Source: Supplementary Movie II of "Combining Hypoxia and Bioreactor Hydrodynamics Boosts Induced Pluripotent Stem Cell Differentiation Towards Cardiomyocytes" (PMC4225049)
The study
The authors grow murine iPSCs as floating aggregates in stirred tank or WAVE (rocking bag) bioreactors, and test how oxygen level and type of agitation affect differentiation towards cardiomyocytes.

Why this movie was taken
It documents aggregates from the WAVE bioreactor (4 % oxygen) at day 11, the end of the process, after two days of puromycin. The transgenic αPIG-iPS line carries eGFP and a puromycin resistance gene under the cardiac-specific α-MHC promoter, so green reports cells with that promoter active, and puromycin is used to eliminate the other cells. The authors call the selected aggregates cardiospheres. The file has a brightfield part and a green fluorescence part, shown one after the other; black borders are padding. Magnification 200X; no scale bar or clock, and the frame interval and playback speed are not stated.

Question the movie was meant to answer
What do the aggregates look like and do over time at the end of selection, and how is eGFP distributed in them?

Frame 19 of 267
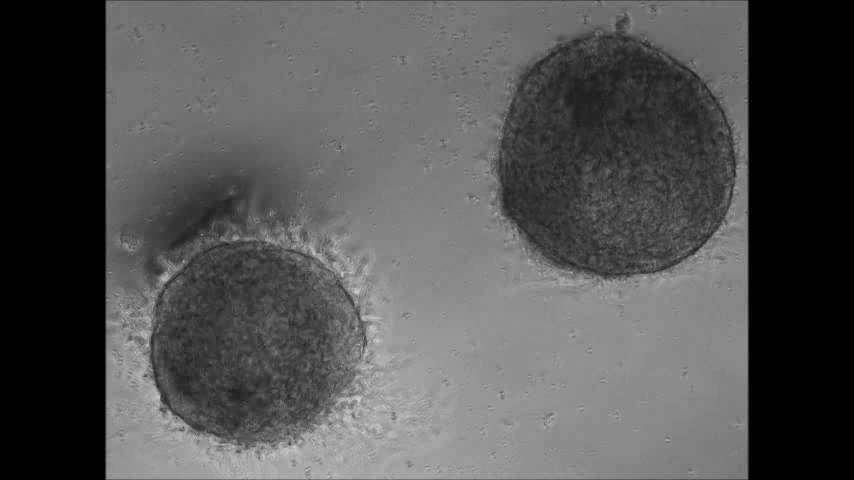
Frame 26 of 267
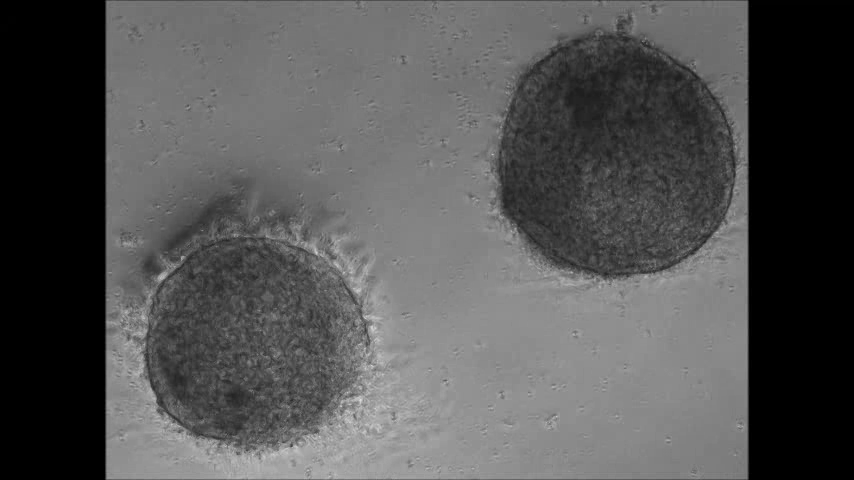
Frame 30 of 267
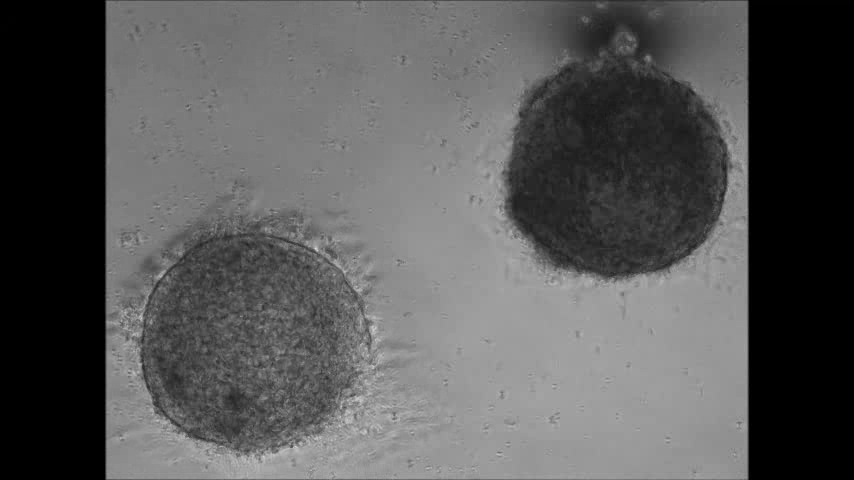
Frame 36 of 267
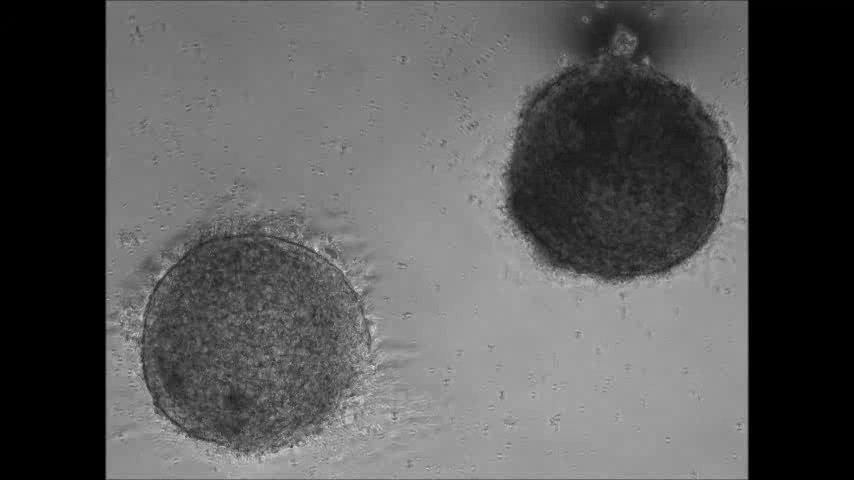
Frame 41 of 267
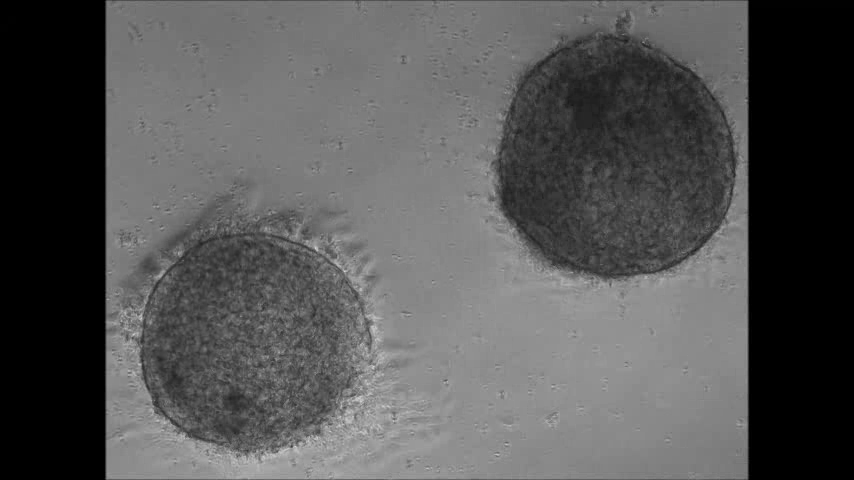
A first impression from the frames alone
Both visible axes shorten together, so the unseen axis must lengthen strongly or the aggregate must lose volume. Seen: at peak the darker sphere narrows by about 8-9% and shortens by about 10% in the other axis; the paler sphere also shrinks in both axes. Simple geometry: at constant volume the darker sphere would have to become about 20% taller; if it shrank equally in all axes it would lose roughly a quarter of its volume. Established knowledge: muscle cells keep nearly constant volume. Inference: either contractile cells lie mainly parallel to the dish plane, as around the equator of a settled aggregate, or fluid is squeezed from spaces or a cavity, like a small pump. The notes assumed thickening, but the movie does not show height.

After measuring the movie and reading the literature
Heart-cell balls shrink both ways when beating
In both filmed balls of lab-grown mouse heart cells, every beat we could measure shrank the outline about equally in both visible directions, but this flat view cannot show whether they grow taller or briefly lose fluid.

The test that would settle this finding, height or volume through a beat, cannot be run on this movie, and the one indirect focus test did not favour the explanation I still prefer.

What is seen is firm for these two spheres. In 12 of 12 measured beats, three brightfield and three green in each, width and height shorten together. At brightfield peaks the dark sphere's area falls to 0.83-0.84 and the pale one's to 0.88; full green beats give 0.84-0.85 and 0.89-0.90, and two green beats are small, 0.93-0.94, perhaps sampled off peak. The first reader's percentages are slightly high. While one sphere beats, the other keeps its outline in the same frame. Green texture shrinks with the outline, and a synthetic control recovered a known shrinkage; fits on the dark sphere are weaker, one patch failed, and brightfield texture disagreed. Summed green changes only 2-4 %. Tilt would shorten one axis only.

Geometry then demands either a 14-19 % taller sphere at constant volume, or 17-23 % volume loss if all axes shrink alike. Conserved green suits both.

A settled sphere that grows taller should lift its rim out of focus. Rim sharpness instead stays at 0.86-1.12 of rest, although 1 px of synthetic blur would cut it to 0.63-0.76, and a real focus change in Movie I alters it by about 40 %. Equal shrinkage in all axes should also move the rim, so this does not establish fluid loss, but it lowers my confidence in simple thickening. Fine green contrast falls 10-18 %, close to 1 px of blur, which points the other way. Summed optical density rises 8-13 % without explanation. Something clear around the spheres is disturbed at each beat; I cannot say what.

I keep thickening at near-constant volume as most likely (about 65 %), resting on established muscle behaviour and a rough, assumed-value argument that so much fluid could not move so fast. Cause and cell orientation are untested.

At day 9, 4 of 4 aggregates move but none changes outline area by more than about 2 %. That is a contrast between two movies, not a controlled comparison.

The paper reports beating only (Figs 1, 4, 5; supplement). Area change is already a routine readout in cardiac organoids (PMC6622471), and PMC7033479 states that video cannot measure volume change. New here are only these measurements; side-view or light-sheet imaging would answer the rest.

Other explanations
1. Substantial volume loss (fluid squeezed from spaces or a cavity): about 12 %; part loss with part thickening: about 15 %. For: both axes shorten in 12 of 12 beats; little rim shift, which partial loss at near-constant height would fit best. Against: speed and size of the exchange (inference); no cavity reported; Fig. 5c shows none but is not a full-depth section. Flow was not measurable.
2. Tilt or roll as the main cause: under 5 %. For: right sphere shifts about 11 px downward; roll may add to its asymmetry. Against: tilt shortens one projected axis; the left sphere barely shifts and shrinks equally.
3. Focus, threshold or exposure artefact: about 3 %. Against: two imaging modes, three thresholds, texture scales with outline, the other sphere unchanged in the same frame.
4. Regional contraction with bulging out of plane instead of whole-body equatorial contraction: about 25 % for the right sphere (a subtype of thickening). For: top edge moves most; upper patch could not be fitted. Against: lower and right patches contract in both axes.
5. Optical disturbance around the spheres: shade beside the most moving edge and coherent 0.5-2 px speck shifts across the field, against about 0.2 px at rest. A deformed liquid surface or soft clear layer is possible; cause untested, too small for 8-25 px edge movements.

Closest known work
Nearest: PMC7033479 (opened), human iPSC cardiac spheroids; says video analysis 'is not capable of measuring volumetric changes' and that outer cells align along the curvature while the centre is more random. Same limitation stated; no two-axis amplitudes in the passages read.
PMC6622471 (opened): fractional area change of beating cardiac organoids as contraction amplitude; quotes about 2-3 % for an earlier 2D patch. Same kind of measurement, no height or volume.
PMC4922542 (opened): edge-based contraction of cardiac microtissues.
PMC5618030 and PMC7290967 (opened): motion-based beating plots.
PMC5343287 (opened): OCT side views of beating cell sheets; no thickness-through-beat value in the passages read.
PMC12079401 (opened): mouse ES cardiac spheroids, beating frequency.
Left as new: the two-axis and green-signal numbers for these two mouse spheres. The volume question stays open; no paper retrieved in my searches measured it for a solid cardiac spheroid.

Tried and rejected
Summed green and summed optical density as thickness gauges: both follow cells per column; summed optical density rose about 8 % (right) and 13 % (left), unexplained, camera response unknown.
Dense optical flow: residual 4-6 px on the right sphere, replaced by affine matching.
Brightfield texture strain: NCC too low, and it gave more shrinkage than the outline.
Speck tracking for expelled fluid: shifts are field-wide and most specks beside the spheres could not be matched.
Rim sharpness as a height gauge: responds to focus but has no micrometre scale.
Absolute times and sizes: not given with the movie.

